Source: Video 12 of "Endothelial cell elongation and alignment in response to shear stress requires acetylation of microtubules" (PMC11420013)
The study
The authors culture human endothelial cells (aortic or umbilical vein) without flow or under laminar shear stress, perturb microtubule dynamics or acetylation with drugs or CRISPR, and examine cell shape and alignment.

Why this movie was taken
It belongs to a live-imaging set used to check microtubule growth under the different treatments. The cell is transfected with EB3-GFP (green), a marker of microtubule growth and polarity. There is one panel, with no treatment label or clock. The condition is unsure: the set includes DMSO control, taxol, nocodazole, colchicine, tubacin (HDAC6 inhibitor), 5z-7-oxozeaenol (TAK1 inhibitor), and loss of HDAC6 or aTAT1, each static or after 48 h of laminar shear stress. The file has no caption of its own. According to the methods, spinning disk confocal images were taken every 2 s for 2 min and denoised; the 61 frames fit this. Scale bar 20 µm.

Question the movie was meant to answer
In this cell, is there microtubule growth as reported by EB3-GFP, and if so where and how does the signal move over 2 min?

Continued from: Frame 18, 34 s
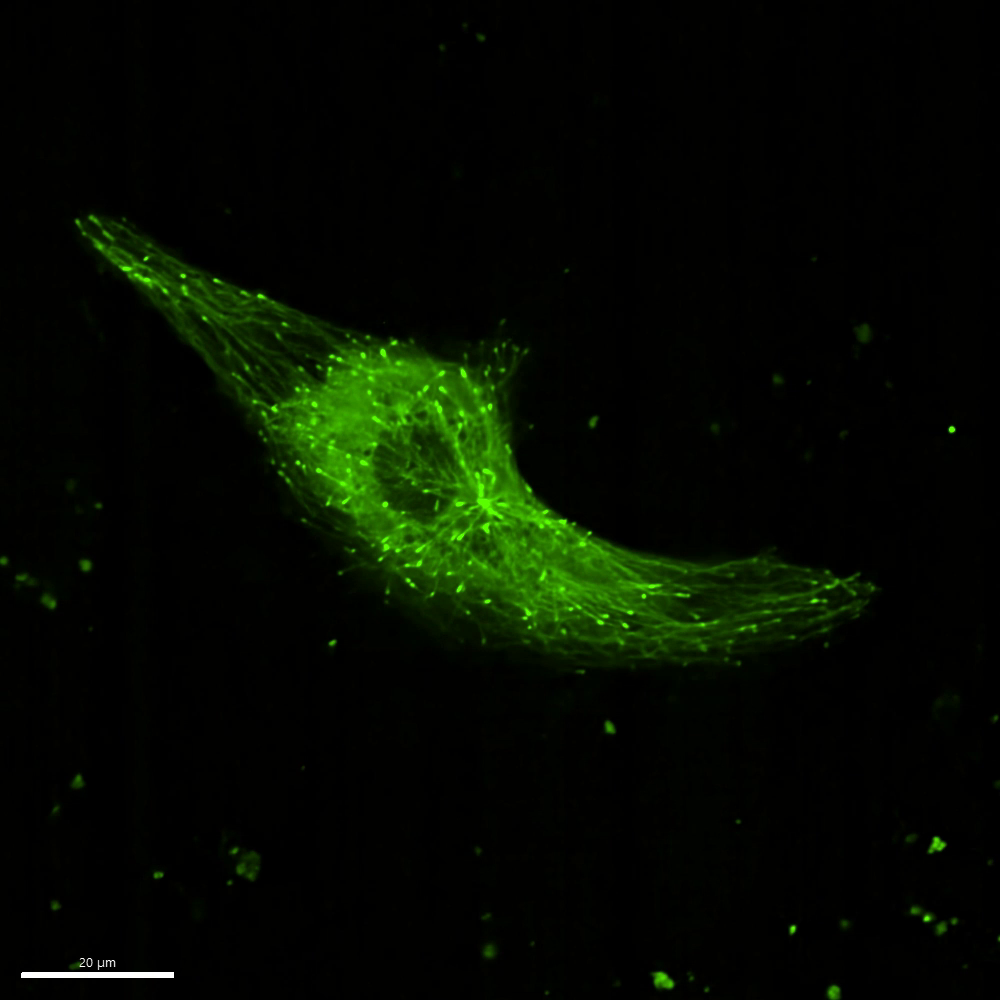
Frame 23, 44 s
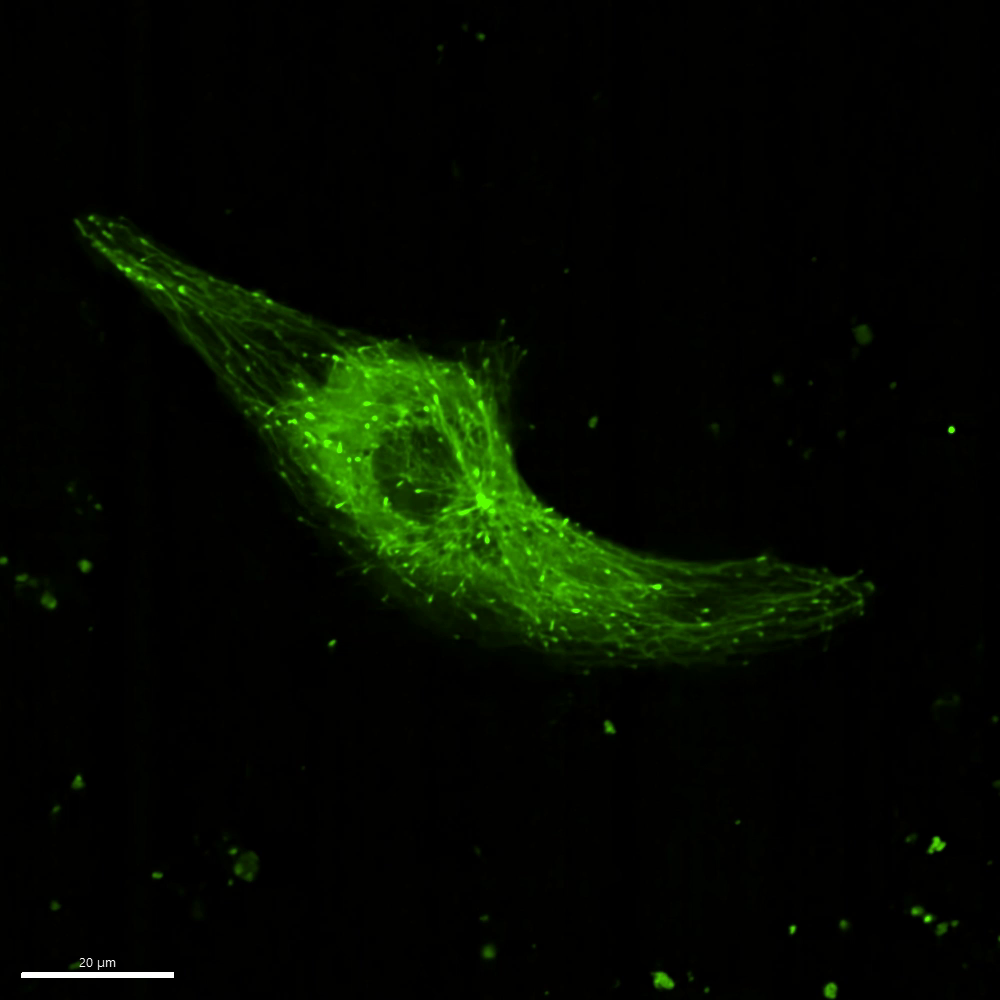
Plus ends keep growing away from the centrosome, most clearly on the side facing the lower margin. There, short EB3 streaks separate from the focus and form a fan by 40-44 s, and individual caps in it move outward at about 0.1 µm/s, one passing from about 3 to 5 µm from the focus. Over the nucleus, one cap can be traced back to 4 s: it has crossed about 3 µm of the nuclear region, away from the centrosome, at a steady 0.08 µm/s, with a filament trailing behind it.

The hooked ray resolves into its parts. By 44 s it has become two separate caps still about 4 µm from the focus, so it was probably two crossing or curved microtubules rather than one growing tip.

In the long arm, the former wedge contracts to a bright spot that keeps creeping toward the arm tip, by a bit over half a micrometre in these 10 s, so the cluster grows slowly rather than stalling. In the side protrusion, one tip climbs steadily while several others remain near the edge, consistent with pausing there.

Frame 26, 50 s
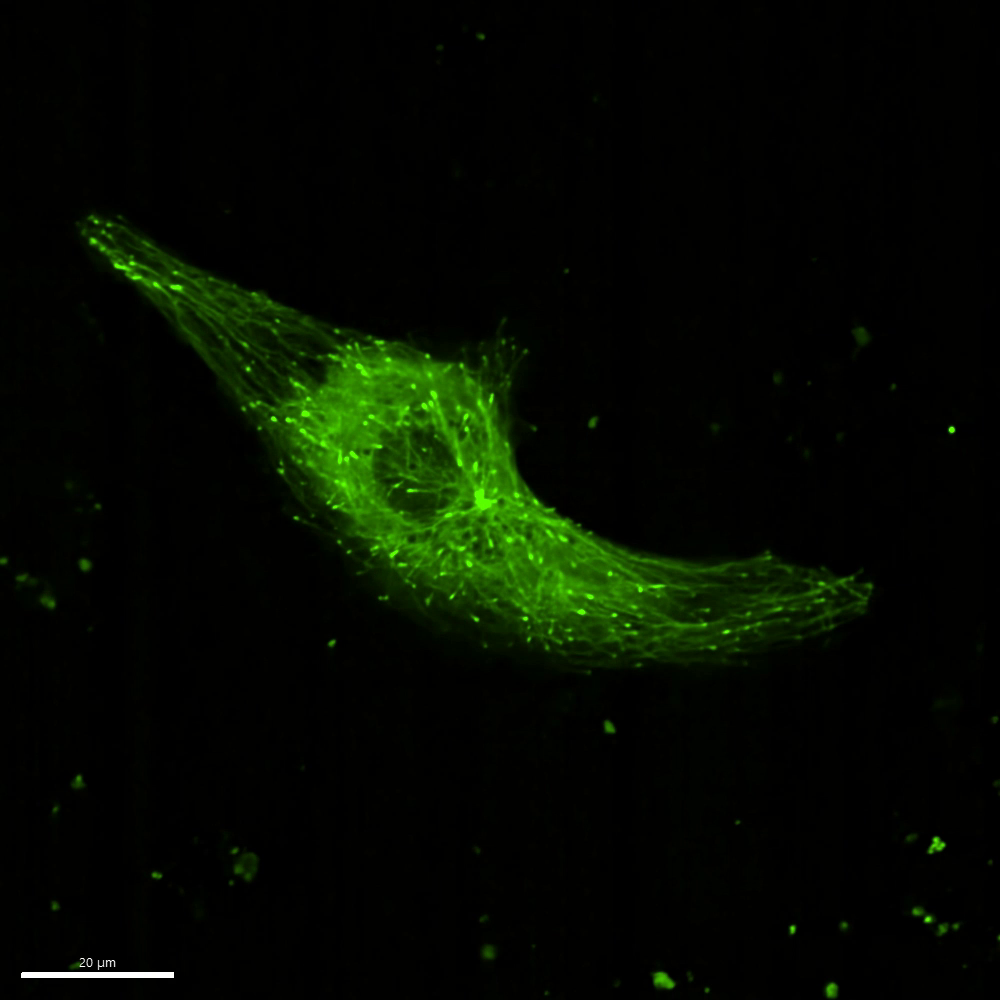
Plus ends continue to grow outward from the organiser, and the fan facing the lower margin is filling in. By 50 s, many short EB3 streaks aligned with the centrosomal spokes cover the zone between centrosome and margin, and caps followed within it step outward at about 0.1 µm/s. The centrosomal focus also becomes larger and more irregular at 48-50 s. New caps may be gathering there before outgrowth, but a focal plane nearer the centrosome could contribute. Of the two caps left from the hook, one stretches into a rod pointing toward the side protrusion, as if its tip had turned outward.

The bright spot in the long arm fades and draws out into a thin line along the arm by 48-50 s while still edging forward. That favours several growing tips over a fixed aggregate.

The cap over the nucleus also keeps moving, gaining about 1 µm in these 6 s, one of its quicker runs. The quieter ends are those nearest the edge of the side protrusion, which hold position, consistent with pausing. Growth and pausing thus coexist in this cell.

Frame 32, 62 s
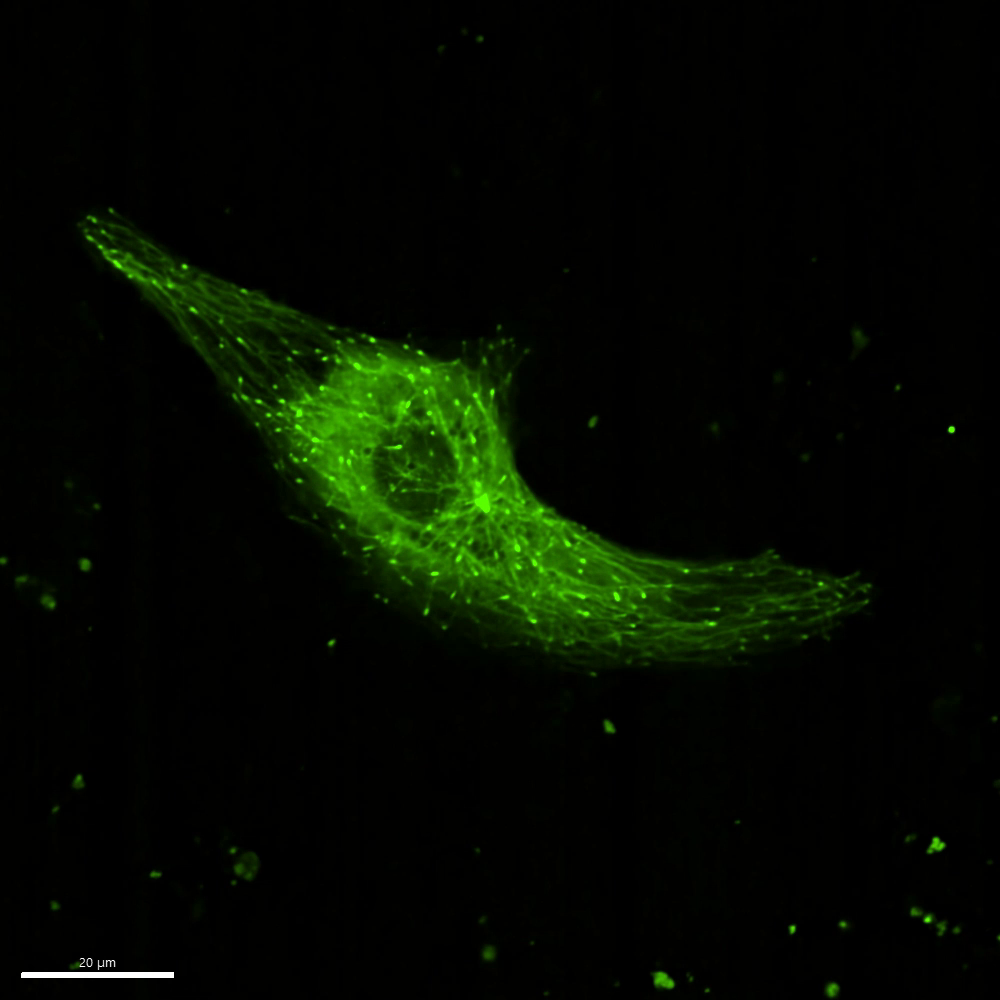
Plus-end growth continues past the halfway point without slowing, at a median near 0.08 µm/s, and comets pass outward through a network whose overall shape barely changes. In the sector between centrosome and lower margin, EB3 caps lie about 5-13 µm from the focus at 62 s. Those that can be followed were already on the way: one moves from 4.5 to 7 µm and another from 5 to 7.5 µm between about 40 and 62 s, at 0.12-0.13 µm/s. At that pace a cap leaving the centrosome at 50 s would be only about 1.5 µm out.

The centrosomal focus, enlarged at 50 s, is more compact by 62 s. That fits caps departing, and focus may contribute.

Near the shorter arm's tip, thick EB3 patches give way to a row of smaller spots, again suggesting clustered ends that separate or lose their caps. Over the nucleus, the long-followed cap moves on toward the far side. In the side protrusion, one comet has begun to climb from the base while the outermost ends stay close to the edge. The arms do not lengthen, so growth here is probably balanced by pausing and shrinkage, although EB3 does not mark shrinking ends.

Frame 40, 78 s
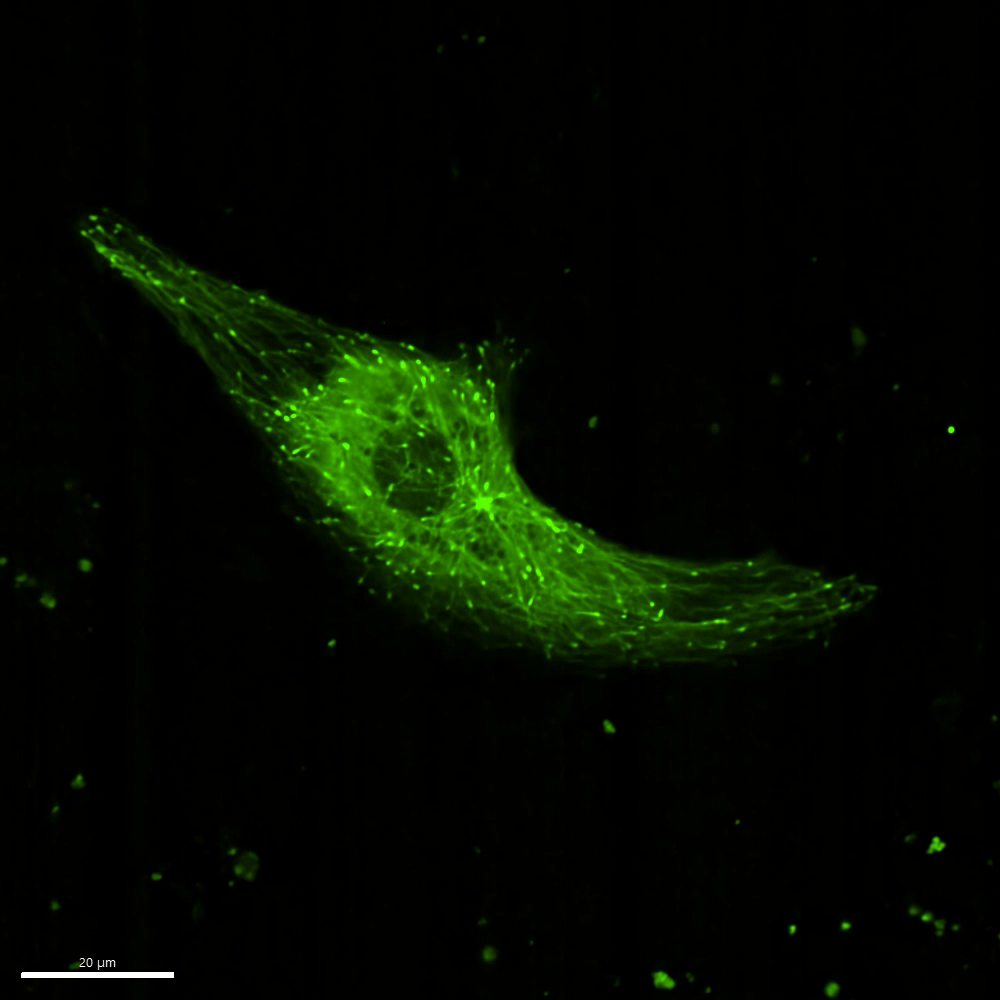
Plus ends keep growing at a steady slow pace, and the centrosome sends out another set. Its EB3 focus, compact at 62 s, shows short rays in several directions by 76-78 s. Three of them leave the focus at about 64-70 s and move out at about 0.1 µm/s, toward the concave edge, the nucleus and the side protrusion, so this opening is at least partly real outgrowth. Toward the lower margin and the base of the long arm, elongated caps line up on the same spokes by 78 s. Some lie about 12 µm out, too far to have left the centrosome in these 16 s, so successive tips probably share these routes.

In the side protrusion a comet climbs from the base toward the edge at about 0.07 µm/s while the outermost ends dim, so growing tips do enter as edge ends lose caps. Not all growth is outward: from about 68 s, caps at the upper nuclear border move across the nucleus toward the centrosome, so some microtubules there point the other way and probably start from a non-centrosomal site or bend back around the nucleus.

The arms still barely change length.

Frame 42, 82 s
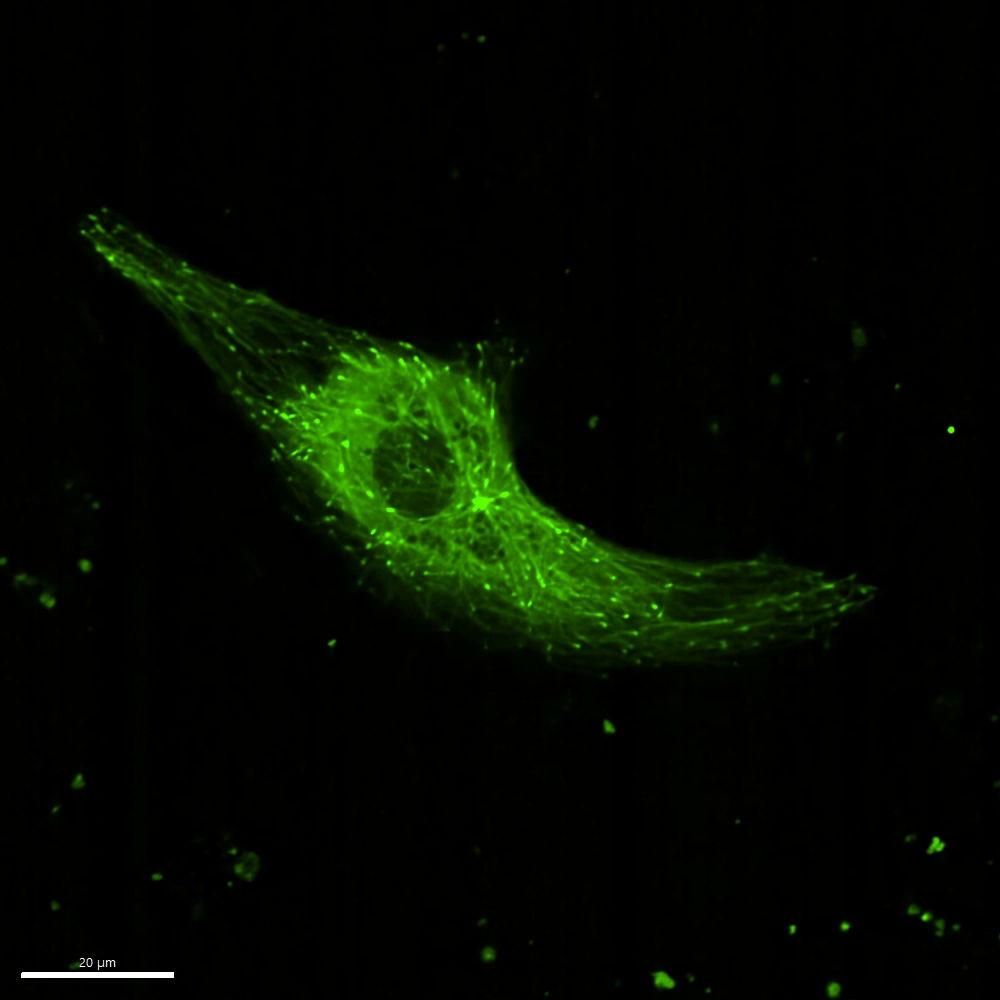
Plus ends keep growing, and the caps launched from the centrosome are still moving out. The rosette's outline shrinks through 80 s to a compact, irregular focus by 82 s, and caps over the nucleus fade with it, so a small focus change contributes. But the caps heading for the concave edge, the nucleus and the side protrusion continue outward at about 0.1 µm/s, only a few tenths of a micrometre in these 4 s. The outward wave is therefore real but too slow to stand out over two frames.

Toward the base of the long arm, neighbouring EB3 caps become a nearly continuous streak on one spoke, as expected if several tips share that microtubule route. Along the concave edge, a hooked pair of caps gives way to separate spots, probably crossing tips that moved apart. A bright pair farther along the arm barely moves, consistent with paused or slow ends.

In the side protrusion, caps at the base thin and dim, but the comet that entered earlier keeps climbing toward the edge. Over the upper nucleus, caps still move toward the centrosome, against the general direction.

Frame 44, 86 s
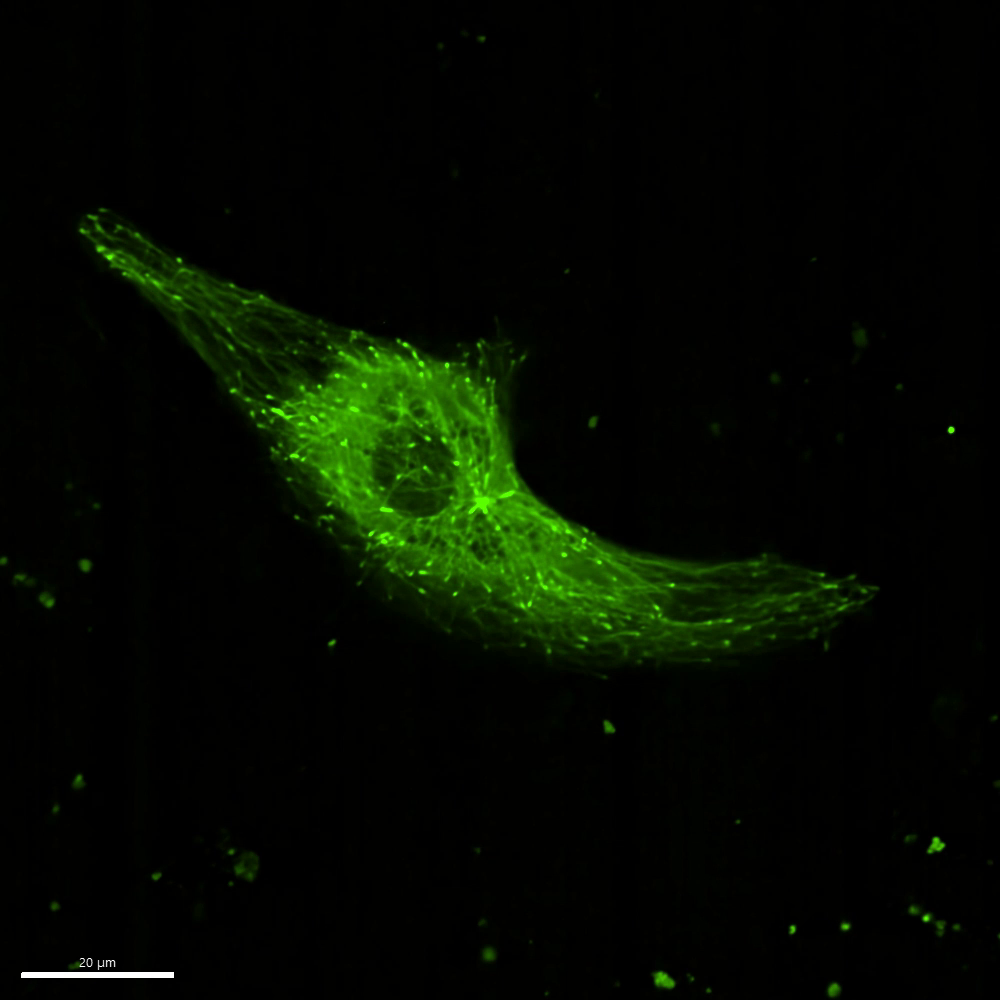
Two plus ends put on a brief spurt. The EB3 cap that left the centrosome toward the concave edge lengthens into a bright rod, its front advancing about 0.8 µm by 86 s. Another, at the nuclear border away from the centrosome, brightens and moves outward by a similar amount, with a thin filament trailing it over the nucleus. Both reach about 0.2 µm/s, two to three times the usual pace of comets in this cell and closer to what is reported for other endothelial cells, so slow growth here is not a fixed ceiling. Over two frame steps the rate is still rough.

More caps appear over the nucleus as its rim blurs, so a slight focus change probably adds to their brightness and to the reopened centrosomal rays. It does not readily explain the forward shift of the two caps.

Toward the long arm's base, the nearly continuous streak breaks into separate caps, supporting several tips sharing a route. Outer ends of the side protrusion barely move, consistent with pausing.

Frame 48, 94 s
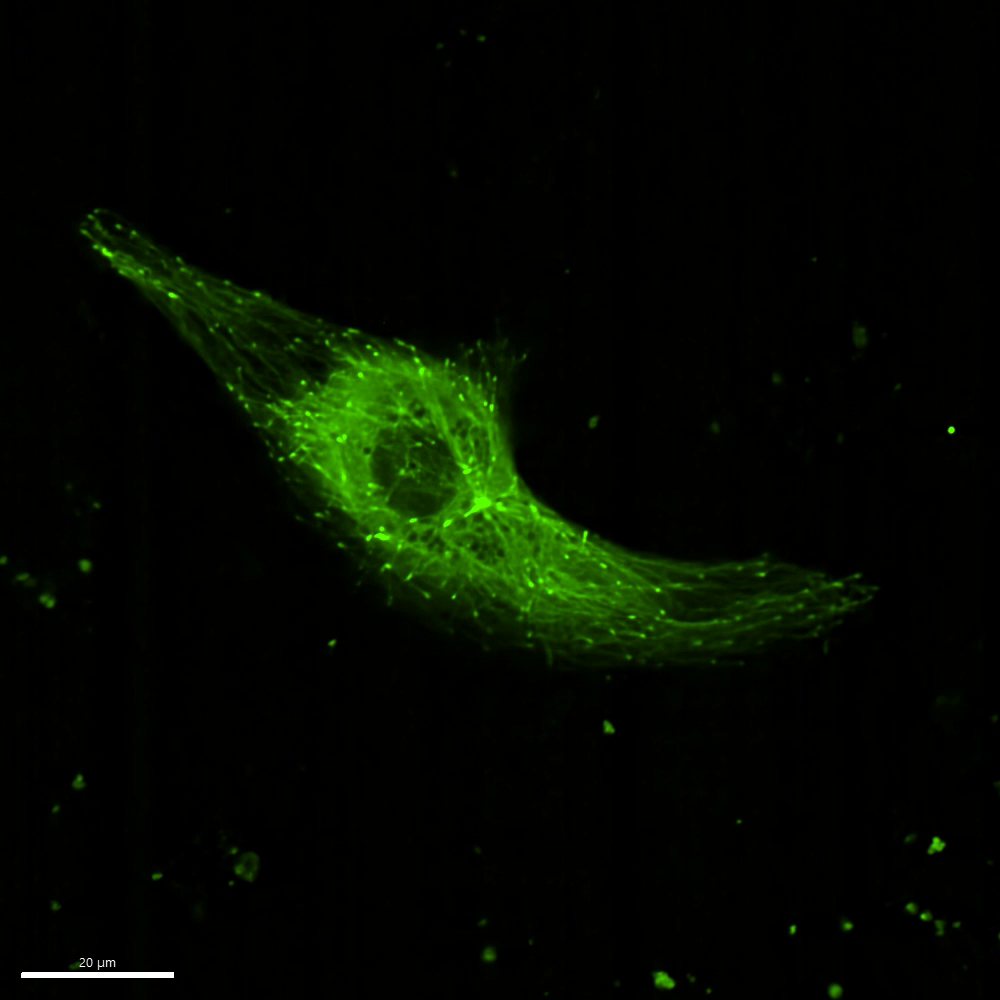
Single plus ends alternate runs and stops while comets across the cell keep moving. The EB3 cap at the nuclear border runs on outward by about 1.4 µm until 92 s, over 0.2 µm/s, then dims in place by 94 s. The rod heading from the centrosome to the concave edge reaches the edge by 88 s, stops, thins and is nearly gone by 94 s, when a faint filament bends from its end along the edge toward the side protrusion. Its tip probably lost its cap on meeting the cell edge, or turned along it. Another cap already sits on that edge and creeps the same way.

On the centrosome's opposite side, streaks line up beneath the nucleus by 92-94 s. The ray nearest the focus lengthens from 2.5 to 3.1 µm, and a cap about 5 µm out advances roughly half a micrometre, both at 0.07-0.09 µm/s, so two tips are growing in turn along one route.

The rosette closes as caps over the nucleus and lower margin dim and spokes toward the side protrusion sharpen, so focus contributes. The patch below the nucleus gathers into a compact cluster that shifts slightly outward, consistent with several slow ends.

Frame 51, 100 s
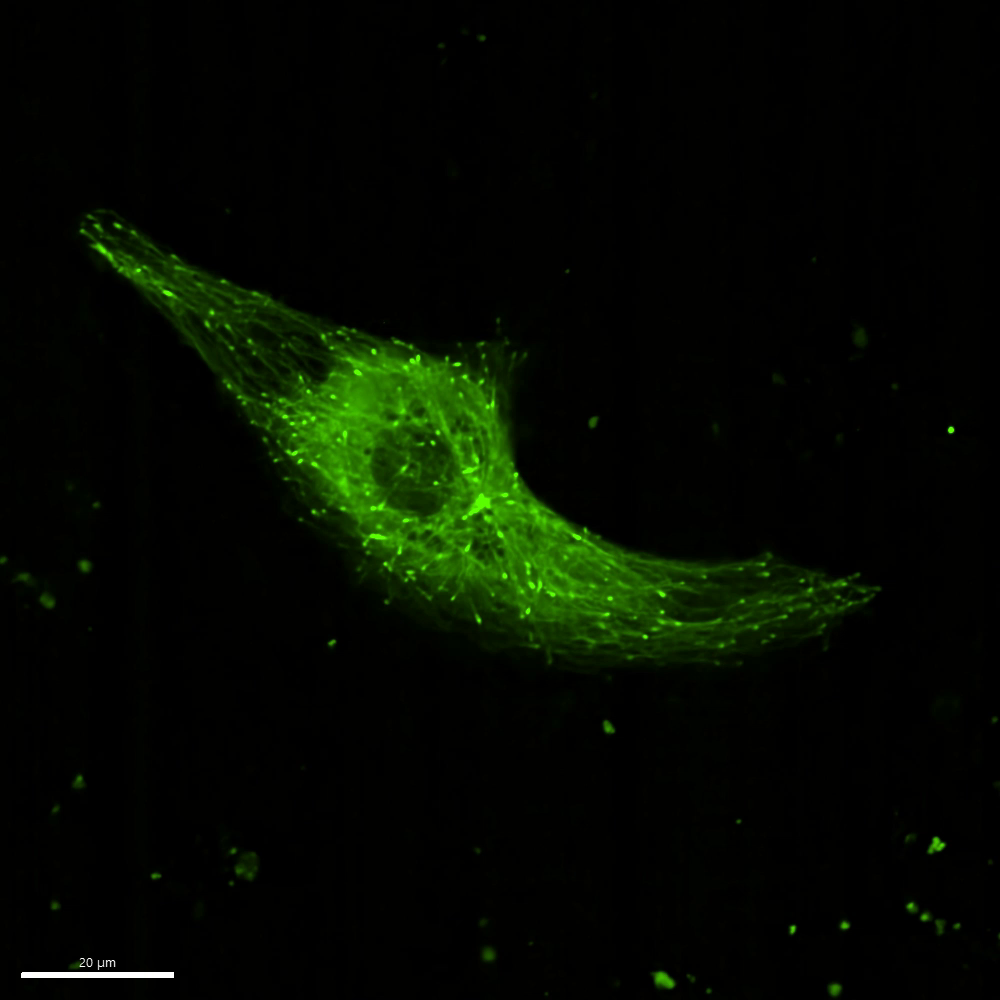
Plus ends keep reaching out, but at the margin some of them wait. On a spoke running from the centrosome toward the lower margin, two EB3 caps sit close together about 15 µm out, and the leading one gains only about 0.1 µm between 96 and 100 s, so it is slow or pausing. A neighbouring cap closer to the long arm barely advances either. Below the nucleus, in contrast, the bright patch moves about 0.8 µm outward, so it is a group of growing ends rather than bundled lattice. The ray leaving the centrosome beside it also lengthens further, to about 3.5 µm.

At the concave edge toward the long arm, a rod-like cap that met the boundary nearly end-on shrinks to a small spot by 98-100 s. Its tip probably stopped growing there and lost EB3, as the earlier rod may have done. Nearer the centrosome, two caps now sit one behind the other on the concave edge, the leading one creeping toward the side protrusion, so some tips that reach the edge probably continue along it.

More caps appear over the nucleus and lower margin, and short rays reopen at the centrosome, while the spokes toward the side protrusion soften. This reverses the change seen at 94 s, so focus explains part of it.

